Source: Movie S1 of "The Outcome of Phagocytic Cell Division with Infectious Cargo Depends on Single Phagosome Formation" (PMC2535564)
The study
The authors let mouse macrophage-like J774.16 cells ingest Cryptococcus yeasts or inert polystyrene beads, film them for about 24 h, and ask how ingested particles are shared out if the host cell divides, compared with a chance model.

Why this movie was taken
It is an example recording of a yeast-containing cell. The text pairs it with a figure panel of J774.16 cells that took up heat-killed Cap67, an acapsular (capsule-lacking) C. neoformans strain; the movie caption itself does not name the strain, so that is likely but not certain. Cells were activated with LPS and interferon-gamma, incubated with particles for 60 min, washed, and imaged at 37°C on an inverted microscope (10× or 20×; 20× for the paired figure). Single greyscale panel, no fluorescent marker described. One frame every 4 min; printed clock runs from 0 to 676 min, with 0 about 1 h after phagocytosis began. No scale bar is evident in the frames supplied.

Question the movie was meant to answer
What happens to the host cell and to the yeasts inside it over time, and where do the yeasts end up?

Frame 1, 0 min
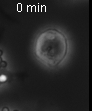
A macrophage-like J774 cell, activated with LPS and interferon-gamma, has had an hour to engulf Cryptococcus and now sits alone on the substrate. Such cells normally wrap a bound yeast in actin-driven membrane and seal it into a phagosome, which then fuses with lysosomes and is typically carried by microtubule motors toward the cell centre. J774 is a proliferating line, so a loaded cell can still enter mitosis, and its phagosomes must then go to one daughter or the other. If the yeasts are heat-killed, as is likely here, they cannot bud or actively escape, so their fate would depend on the host. The experiment asks whether sharing follows chance or whether phagosomes travel together.

At this point the host looks intact and in interphase or nearly so: its margin is smooth and slightly tapered at one end, with no cleavage furrow or clear metaphase plate. A darker, granular central region probably includes the nucleus and surrounding organelles. A pale oval body near the blunt end could be a yeast-containing phagosome or a vacuole, and further yeasts may lie within the central texture, but I cannot count them reliably. The small ring-like bodies beyond the cell are probably yeasts, uningested or belonging to neighbours.

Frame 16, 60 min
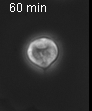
The macrophage is pulling in its margin and becoming more compact, while its interior reorganises without dividing. Its outline shortens and it becomes brighter in phase, which suggests a thicker, less spread cell, although a focus shift could add to this. Actomyosin tension in the cortex, with loosened adhesion, would produce such rounding. By 60 min one end is drawn to a point, probably where the membrane is still held to the substrate.

The pale body at the blunt end grows into a large rounded compartment by about 40 min, then looks broader and less distinct. Fusion with endosomes or lysosomes, or fluid uptake, could enlarge a phagosome or vacuole this way, though I cannot confirm a yeast inside. Dark, curved internal edges shift between 32 and 48 min, probably as compartments or the nucleus move past one another. Rounding could precede mitosis, but there is no convincing chromosome plate or cleavage furrow, so entry into division remains unproven.

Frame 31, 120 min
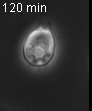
The macrophage rounds fully and then re-polarises without dividing, while its probable yeast cargo becomes readable. By 100 min the tethered point is gone and at least four round bodies ring a pale, star-shaped centre. Its scalloped sides fit the bodies' curves, so yeast-filled phagosomes are probably pressing into soft contents, either the nucleus or organelle-rich cytoplasm around the centrosome. Dynein pulling phagosomes inward along microtubules could gather them this way, though crowding alone might too.

From 112 min one side extends, with curved bands behind a bright edge, and by 120 min the cell is elongated with small pointed projections there. Actin polymerisation probably drives this front, while most of the clearly visible bodies lie in the opposite half. With no furrow seen, the rounding now looks more like a shape change than mitosis. The pale "compartment" I described earlier, now seen as a shifting curved fold and then an edge cap, may instead have been a thick membrane ruffle.

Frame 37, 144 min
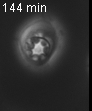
The macrophage gathers its probable yeast cargo into a more complete rosette, then begins to spread again without dividing. The pointed projections are gone by 124 min, so the polarisation I described was brief. Bodies now also line the forward side of the star, and by 144 min roughly seven surround it. A dark arc beside them, faint at 124 min, sharpens and curves around that side of the cluster.

The bodies keep their arrangement while the cell outline changes, suggesting they are held together. Separate phagosomes could be docked around the centrosome by dynein, or they could have fused into one shared compartment whose boundary is the arc. The arc could equally be a nuclear edge or membrane fold, so fusion is unproven.

Between 140 and 144 min the outer cell broadens and loses its bright, sharp rim, probably as actin-driven spreading thins it, though defocus may contribute. No furrow appears.

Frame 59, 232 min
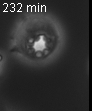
The macrophage keeps its probable yeasts in one cluster for another 88 minutes without dividing, while the pale space among them swells, shrinks and partly refills. Its area grows by about half between 144 and 152 min and stays near that until 164, falls by roughly 40% by 192, then recovers about half of that loss by 220–232. As it enlarges, the body that lay between it and the dark arc no longer separates them, and the pale area reaches the arc directly.

That favours the arc being the boundary of a fluid-filled vacuole, with yeasts against its wall. The centre is uniform with no visible nucleoli, and a nucleus would not readily lose and regain area this way, so my earlier reading of it as nucleus or organelle-rich cytoplasm now looks less likely. Fused phagosomes could form such a space, but separate phagosomes indenting a vacuole from outside would look similar. Uptake and loss of fluid could change its size, though flattening of the host could contribute.

Around it, the cell margin broadens and shifts, with bright patches beside the cluster at 152 and 188 min, probably transient actin-driven ruffles. By 232 min the cell is broadly rounded with a pointed side projection, perhaps an adhesion or retraction site. There is no furrow, so cargo sharing remains untested.

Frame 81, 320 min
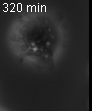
The macrophage shrinks the pale space between its probable yeasts in two steps, and they close in on one another without dispersing or being divided between daughters. The star loses about a third of its area between 240 and 244 min and mostly stays near that size, with a brief stretch at 280. It then halves by 296, and by 320 is a small remnant with thin arms running between tightly packed round bodies. This supports a fluid-filled space, since a nucleus would not readily collapse like that. The channels favour fused phagosomes, though a vacuole squeezed among separate ones remains possible. Ion and water efflux could drain it, as in macropinosomes of other macrophages, where sodium and chloride exit drives shrinkage (PMC9203271); flattening of the spreading cell may contribute or reduce its contrast.

The first step coincides with bodies moving back between the star and the arc, seen by 244–248 min with a pale strip beneath the arc, so part of that loss may be an arm pinched off as yeasts shift within the cluster. The margin ruffles near 292 min, forms a point by 304, and broadens by 320, probably through actin-driven spreading. A passing neighbour carries similar round bodies, strengthening their identification as yeasts. No furrow appears.

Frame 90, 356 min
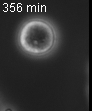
The macrophage abruptly lets go of its spread shape and rounds into a near-perfect sphere, probably entering mitosis. It stays broad, with a shifting margin, until 344 min, then by 352 is a compact disc with a sharp bright rim, and by 356 is smaller and brighter still. In other animal cells, CDK1 activity dismantles adhesions while RhoA-driven actomyosin stiffens the cortex and osmotic pressure swells the cell against it, making room for the spindle. This rounding is smoother and more symmetrical than the one near 100 min, but chromosomes are not resolved, so detachment or early death remains possible; no blebbing is seen.

Before rounding, the star remnant breaks into small pale spots by 336 min, finishing the vacuole's shrinkage or fragmentation. One larger pale compartment persists beside the dark centre. The yeasts are last discernible on that same side, then blur as the cell thickens, so their arrangement is hidden, not necessarily lost. No furrow yet.

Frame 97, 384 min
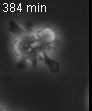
The macrophage leaves its rounded state and appears to begin cytokinesis, supporting the mitotic reading of the rounding. It holds as a tight sphere through 372 min, about 20 minutes, probably while chromosomes align on a hidden spindle. By 376 it has elongated, with an indentation on one flank. In other animal cells, the anaphase spindle activates RhoA at the equator, where an actomyosin ring pinches inward. By 380 a smaller lobe is partly set off from a larger one, though complete separation is not shown.

The cortex then loosens abruptly: the margin ruffles by 380, and thin, dark protrusions reach out in several directions by 384, probably Rac- and Arp2/3-driven lamellae re-adhering as mitosis ends. Blebbing during cell death remains an alternative.

The persistent pale compartment lies in the larger lobe at 380, with a second pale body beside it, and small refractile bodies cluster there by 384. A long pale body now also lies at the neck between the lobes, where a furrow would push against it; its fate is not yet settled. This hints that cargo is going mostly to one daughter, but the yeasts cannot be counted and the smaller lobe's contents are obscured.

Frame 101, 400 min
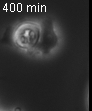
The macrophage has now become two daughters, and every yeast I can make out is in one of them. By 388 min two rounded cells lie side by side, one full of dark-rimmed bodies, the other smooth except for a pale central patch. The smooth daughter flattens by 392 into a dark, angular sheet that keeps changing shape, probably by Rac-driven spreading and re-adhesion. The loaded daughter still puts out short-lived projections at 392, then is compactly round at 396 and 400. Two active cells make death unlikely, though final abscission is not resolved.

In the loaded daughter, bodies again surround a pale star by 396. My earlier view that this space was finished was premature: it re-expanded or re-formed. The cluster probably passed through division as one unit, as fused or tethered phagosomes would. About seven independently sorted yeasts would all enter one daughter in roughly 1 in 64 divisions, but the count is uncertain and one division cannot exclude chance.

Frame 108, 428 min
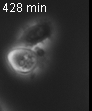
The two daughters begin to move independently, yet the loaded one keeps its probable yeasts as a group. It is compact and bright-rimmed at 408 min, then throws out a broad, dark, ragged lamella toward its sister at 412 and withdraws it by 416. It elongates past its sister by 420–424 with a thin dark foot, then shortens again by 428. Cortical contraction alternating with actin-driven spreading probably produces this as adhesion recovers after mitosis.

Inside, the pale star stretches at 404, then breaks into small patches and channels as the bodies crowd together. Drainage or refolding of a shared vacuole could do this, but focus and cell thickness also change. The cluster still shifts with its host, consistent with tethered or fused phagosomes.

The sister remains flat and dark. A rounded body inside it at 416 and irregular pale structures at 420 could be nucleoli, vacuoles or an unrecognised yeast, so all-to-one sharing is likely rather than proven. A small dark body sits between the daughters, continuous with a dark chain from the sister at 424; the lamella of the loaded daughter covers the same place at 412. It is probably a protrusion of one of them, though a division-bridge remnant is possible, so final abscission stays unresolved.

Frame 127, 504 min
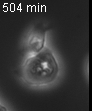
The loaded daughter spreads and settles back onto the substrate, still holding its probable yeasts in one cluster while the two daughters stay in contact. Its thick bright rim weakens from 440 min, and by 504 it is broader and flatter, probably as adhesion and actin-driven spreading recover after mitosis.

The pale star gives way at 452–464 to bright round spots, then returns by 476 and is a compact bright patch by 504. Repeated reappearance fits a shared fluid space being reshaped as yeasts shift against it. However, the spots could be yeasts or small vacuoles at another height, so focus may exaggerate the change; true drainage and refilling is unproven.

The sister alternates between a dark, elongated sheet with a tapered far end and brief thickening. A pale spot inside it at 440–452 is gone by 456, concentric rings fill its body at 476 and fade by 480, and by 504 it thickens near the contact around a pale angular patch. Such short-lived structures are more like folds, vacuoles or the rounded-up cell body than an engulfed yeast, which should persist, but a yeast passing out of focus cannot be excluded. The small dark body between them is gone by 440, favouring a transient protrusion over a lasting bridge, though abscission itself remains unseen.

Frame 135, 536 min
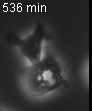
The loaded daughter re-expands the pale space among its probable yeasts, while its sister spreads thin enough to strengthen the case that it inherited none. The space is a sharp star at 516 min, narrows by 520 with a channel curving around one round body, then grows most clearly between 524 and 536. By then it reaches past the bodies to the dark arc, as it did in the mother. A dark outline enclosing bodies and channel together at 520 favours a shared vacuole of fused phagosomes, probably swelling by fluid uptake or endosome fusion, although host flattening could widen it too.

The sister's pale patch is gone by 516, and a curved loop at 532 is gone by 536, so both were probably membrane folds rather than yeasts. By 536 it is a dark sheet with two broad arms, probably extended by actin polymerisation, and no clear yeast shows inside. The daughters still touch.

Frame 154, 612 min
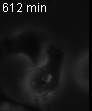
The loaded daughter shrinks the pale space among its probable yeasts again while polarising, and the two daughters briefly draw apart. The space stays large through 568 min, with one round body bulging deeply into it at 548, then shrinks unevenly from 572. By 600 it is a set of narrow patches and channels between crowded bodies, and a small remnant is left at 612. This repeats the mother's swelling and collapse, fitting a fluid compartment that loses water and membrane, although squeezing as the cell changes shape could contribute. The bulging body could be a yeast inside a shared vacuole or a separate phagosome denting it. The 612 frame is dimmer throughout, so lost contrast there is not biological.

A thin foot reaches out by 572, is much shorter by 588, and by 612 a broader one extends beside the sister, probably driven by actin; the yeasts stay behind in the cell body. The sister switches between elongated and broad sheets without a convincing yeast, strengthening the all-to-one reading.

The sister touches its sibling only at a narrow corner by 604, and at 608 its body has pulled clear, leaving one or two thin dark threads across the gap. These could be retraction fibres from shared adhesions or a late division bridge. By 612 the sister reaches back in a wedge toward the loaded daughter.

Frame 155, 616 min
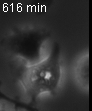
The loaded daughter draws in the foot it had just extended, while its probable yeasts stay together in the cell body. The broad, dark-tipped foot at 612 min is a thin, fading taper by 616, so this extension lasted only minutes. Weak adhesion at the tip, with actomyosin pulling it back, would explain that. At the opposite end a bright curved cap replaces a thin edge, probably a membrane ruffle or a thickened rear.

The pale remnant changes from a narrow, crooked patch to a compact star with concave sides, as round bodies press on it from new angles. A smaller round spot beside it and an angular patch nearer the cell margin are probably other pockets or bodies in the cluster. This fits fluid being reshaped more than clear refilling; the frame is brighter throughout, so the star's added brightness is not evidence of swelling.

The sister stays flat and dark with no convincing yeast, still apparently touching the loaded cell, so the all-to-one reading is unchanged.

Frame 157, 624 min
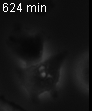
The loaded daughter re-extends its foot within minutes and squeezes the pale space among its probable yeasts again. The faint taper is a broad, dark lamella by 620 min, then by 624 narrows and swings away from the sister. Actin-driven protrusion with weak, short-lived adhesion would give this repeated probing, while the cluster stays in the cell body.

The star becomes a small pointed remnant at 620 and a tiny triangle by 624; the first step precedes the general dimming at 624, so the loss of area is probably real. The round spot beside it keeps its size and outline, which suggests a separate body or pocket rather than part of the star. A dark-outlined oval near the sister at 620 may be the pale body beside that spot at 624, perhaps an endosome or yeast moving inward.

The sister shows a dark ring with a bright centre at 620, not discernible at 624. A ruffle or macropinosome is likely, but a yeast is possible, so all-to-one sharing remains unproven.

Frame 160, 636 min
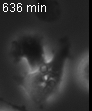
The loaded daughter throws its foot out again, while its probable yeasts stay mostly in the cell body. The foot is largely drawn in at 628 min, a slender taper by 632 and a broad, dark lamella beside the sister by 636. This again fits actin-driven protrusion with short-lived adhesion.

The pale space becomes several pockets by 636, with a crescent capping one round body and a pointed patch below. The spot I took for a separate body stays round through 628, but an angular patch in its place at 636 suggests a deformable fluid pocket rather than a yeast. Greater overall brightness at 636 helps reveal these edges, so refilling is unproven.

A dark-rimmed sphere now sits where the daughters touch, probably a yeast in the loaded daughter and perhaps the pale body seen there at 624. Its owner is uncertain, and no transfer is shown. The sister's outlined oval at 628 is gone by 632, favouring a ruffle or macropinosome.

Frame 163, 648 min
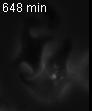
The loaded daughter broadens and probes again with its foot, keeping its probable yeasts grouped near the foot's base, on the side away from much of the sister. The foot is a short wedge at 640 min, then long again at 644 and still out at 648, another quick cycle of retraction and actin-driven protrusion.

The dark-rimmed sphere at the contact is not distinct at 640, but by 644 a faint round body lies just inside the loaded daughter's edge. If it is the same body, it belongs to that daughter, weakening the possibility that the sister owned it. The pale space remains small pockets and a four-pointed junction between bodies, with one compact spot still visible at 648. The overall dimming then hides the rest, so their loss is not evidence of drainage.

The sister extends long, shifting arms and by 648 hooks around its sibling's flank, probably by adhesion-guided spreading. Its pale patch there is probably a fold or a gap between arms. No convincing yeast appears in it.

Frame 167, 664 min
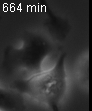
The loaded daughter shifts from one-ended probing to a stretched, two-ended shape, and its cargo settles back into the cell body. The foot stays out through 660 min but is a narrow taper by 664, while a thin dark process now projects from the opposite end, where a short projection had flickered at 652. Actin-driven protrusion with adhesion at both ends would stretch the cell this way.

The probable yeast cluster moves away from the foot's base between 648 and 656, probably carried by cytoplasm or held near the centrosome. Its pale pockets look like one branched channel at 664, fitting a connected fluid space, but that frame is much brighter, so re-expansion is unproven.

The sister withdraws its hooked arm by 652–656, narrows to a wedge against its sibling at 660, then pulls back and broadens by 664. As it pulls back, a pale oval opens between it, the foot and the loaded daughter's body, probably open substrate lit by phase halos from the cells around it. The sharp dark line with bright edges beneath it is then the loaded daughter's own margin, so the two cells have separate outlines there, though abscission remains unseen. The sister's tiny speck looks too small for a yeast, so the all-to-one reading stands.

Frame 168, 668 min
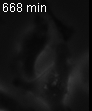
The loaded daughter re-spreads its foot while its probable yeasts stay grouped in the cell body, so the two-ended stretch was brief or is now hard to see. The narrow taper at 664 min is a broader, longer dark lamella by 668, consistent with another round of actin-driven protrusion. The thin process at the opposite end is no longer clear, though the frame is much dimmer, so retraction is only probable.

Inside, the branched pale channel gives way to separate pockets spread farther apart. Yeasts shifting against a soft, fluid-filled space could pinch it apart this way, but dimming may hide thin connections, so neither drainage nor separation into vacuoles is shown.

The sister narrows and lengthens alongside its sibling, and its bright curved edge fades, favouring a ruffle. The pale oval where they meet lengthens with this movement, so it is more likely a gap or thicker cytoplasm than a yeast. The boundary line persists, straighter, and I still see no convincing yeast in the sister.

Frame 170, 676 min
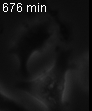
The two daughters end the recording side by side but mostly apart, with the recognisable yeast cargo in only one of them. The loaded daughter's pale pockets rearrange rather than disperse: a central pocket persists while those around it shift or fade, and faint rounded outlines remain grouped near it. This fits yeasts moving against soft, fluid-filled spaces, though low light prevents a count or a test of whether the pockets connect.

The sister's dark sheet pulls back from its far tip and bows away from the loaded cell, leaving a tapering arm that still points toward it. The pale oval between them widens by 676 min and its middle darkens to the level of bare substrate, with brightness left only along its two sides. That pattern fits open ground between two cells, each edged by its own phase halo, so the oval is probably a gap and not part of either cell.

The paired bright edges at 672, softer by 676, then mark the loaded daughter's margin facing this gap. Any remaining contact is probably at the sister's tapering arm, and abscission was never seen. No yeast transfer or expulsion is visible. One division with probable all-to-one inheritance suggests grouped phagosomes, but only many divisions can exclude chance.

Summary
An activated J774 macrophage holds probable yeasts in phagosomes, and one division must distribute them. From 0 to 120 min the cell rounds and re-polarises without dividing. By 144 min about seven round bodies form a rosette around a pale space, probably a fluid-filled vacuole of fused phagosomes or a space between docked ones. The space grows by half by 152 min, shrinks by about 40% between 164 and 192, and partly recovers by 220–232. It then falls in two steps, at 240–244 and 284–296, and fragments by 336, while the yeasts stay together.

The macrophage rounds at 352–356 min, probably entering mitosis, stays spherical through 372, elongates and indents at 376, and becomes two daughters by 388. One contains the recognisable yeast cluster; the other flattens into a mobile sheet by 392. In the loaded daughter the pale space reappears by 396, expands at 524–536, stays large through 568, shrinks by 600 and then rearranges. From 572 min this daughter repeatedly extends and retracts a foot, probably through actin-driven protrusion with weak adhesion. The daughters' bodies draw apart at 608, joined only by thin threads, come close again by 612, and are mostly separated by a gap at 676; abscission is never resolved.

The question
The movie answers partly. The host survives, very probably divides once, and both daughters remain active. The yeasts stay grouped before division (144–320 min), and every recognisable one is in a single daughter afterward. Frames at 388–400 min show this best, supported by 504 and 536 min; dim frames at 624 and 676 add little certainty. I saw no clear budding, expulsion or transfer, and no re-fusion of the daughters.

The yeasts blur during mitotic rounding, and one pale body lies at the neck between the lobes at 384 min, so their passage through cytokinesis is inferred. They cannot be counted exactly. Round or pale structures flicker in the sister (416–420, 440–452, 476, 504, 620 min) and each is soon lost, so a hidden yeast there is unlikely but possible. One probable all-to-one division suggests linked phagosomes, but cannot test sharing against chance; that needs many divisions and the bead comparison. A companion recording, in which both daughters carry visible yeasts, shows that all-to-one is not the only outcome.

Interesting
The pale space swells and collapses in both mother and daughter. It could be a shared phagolysosome regulating its fluid and membrane, which would keep yeasts together. Ion exit shrinks macropinosomes in other macrophages (PMC9203271), so a similar process is plausible. Massive vacuoles are known in macrophages after Cryptococcus is extruded (PMC1988836), but here the space forms around yeasts that are kept. I am moderately confident in the shape changes, less in fusion. Fluid-phase dextran, a LAMP1 membrane reporter and confocal stacks could separate fusion from docking; blocking PIKfyve could test membrane and fluid control.

The empty daughter flattens by 392 min, while the loaded one is still compact at 408 and broadens more slowly, settling by 504. The cargo might hinder spreading, or the daughters might differ in size or adhesion. Confidence is low: in the companion recording where both daughters carry yeasts, one still flattens while the other stays rounded. Compare spreading against cargo load, using beads and unloaded divisions.

The daughters stay close for almost five hours after becoming two bodies, and thin threads span the gap when they part at 608 min. The threads could be a late midbody bridge or retraction fibres. Another companion recording shows daughters that fuse again within about an hour of dividing, with loss of the boundary between them; here their outlines stay distinct. Tubulin and membrane reporters, with photobleaching of a cytosolic label, would test whether their cytoplasm remains connected.

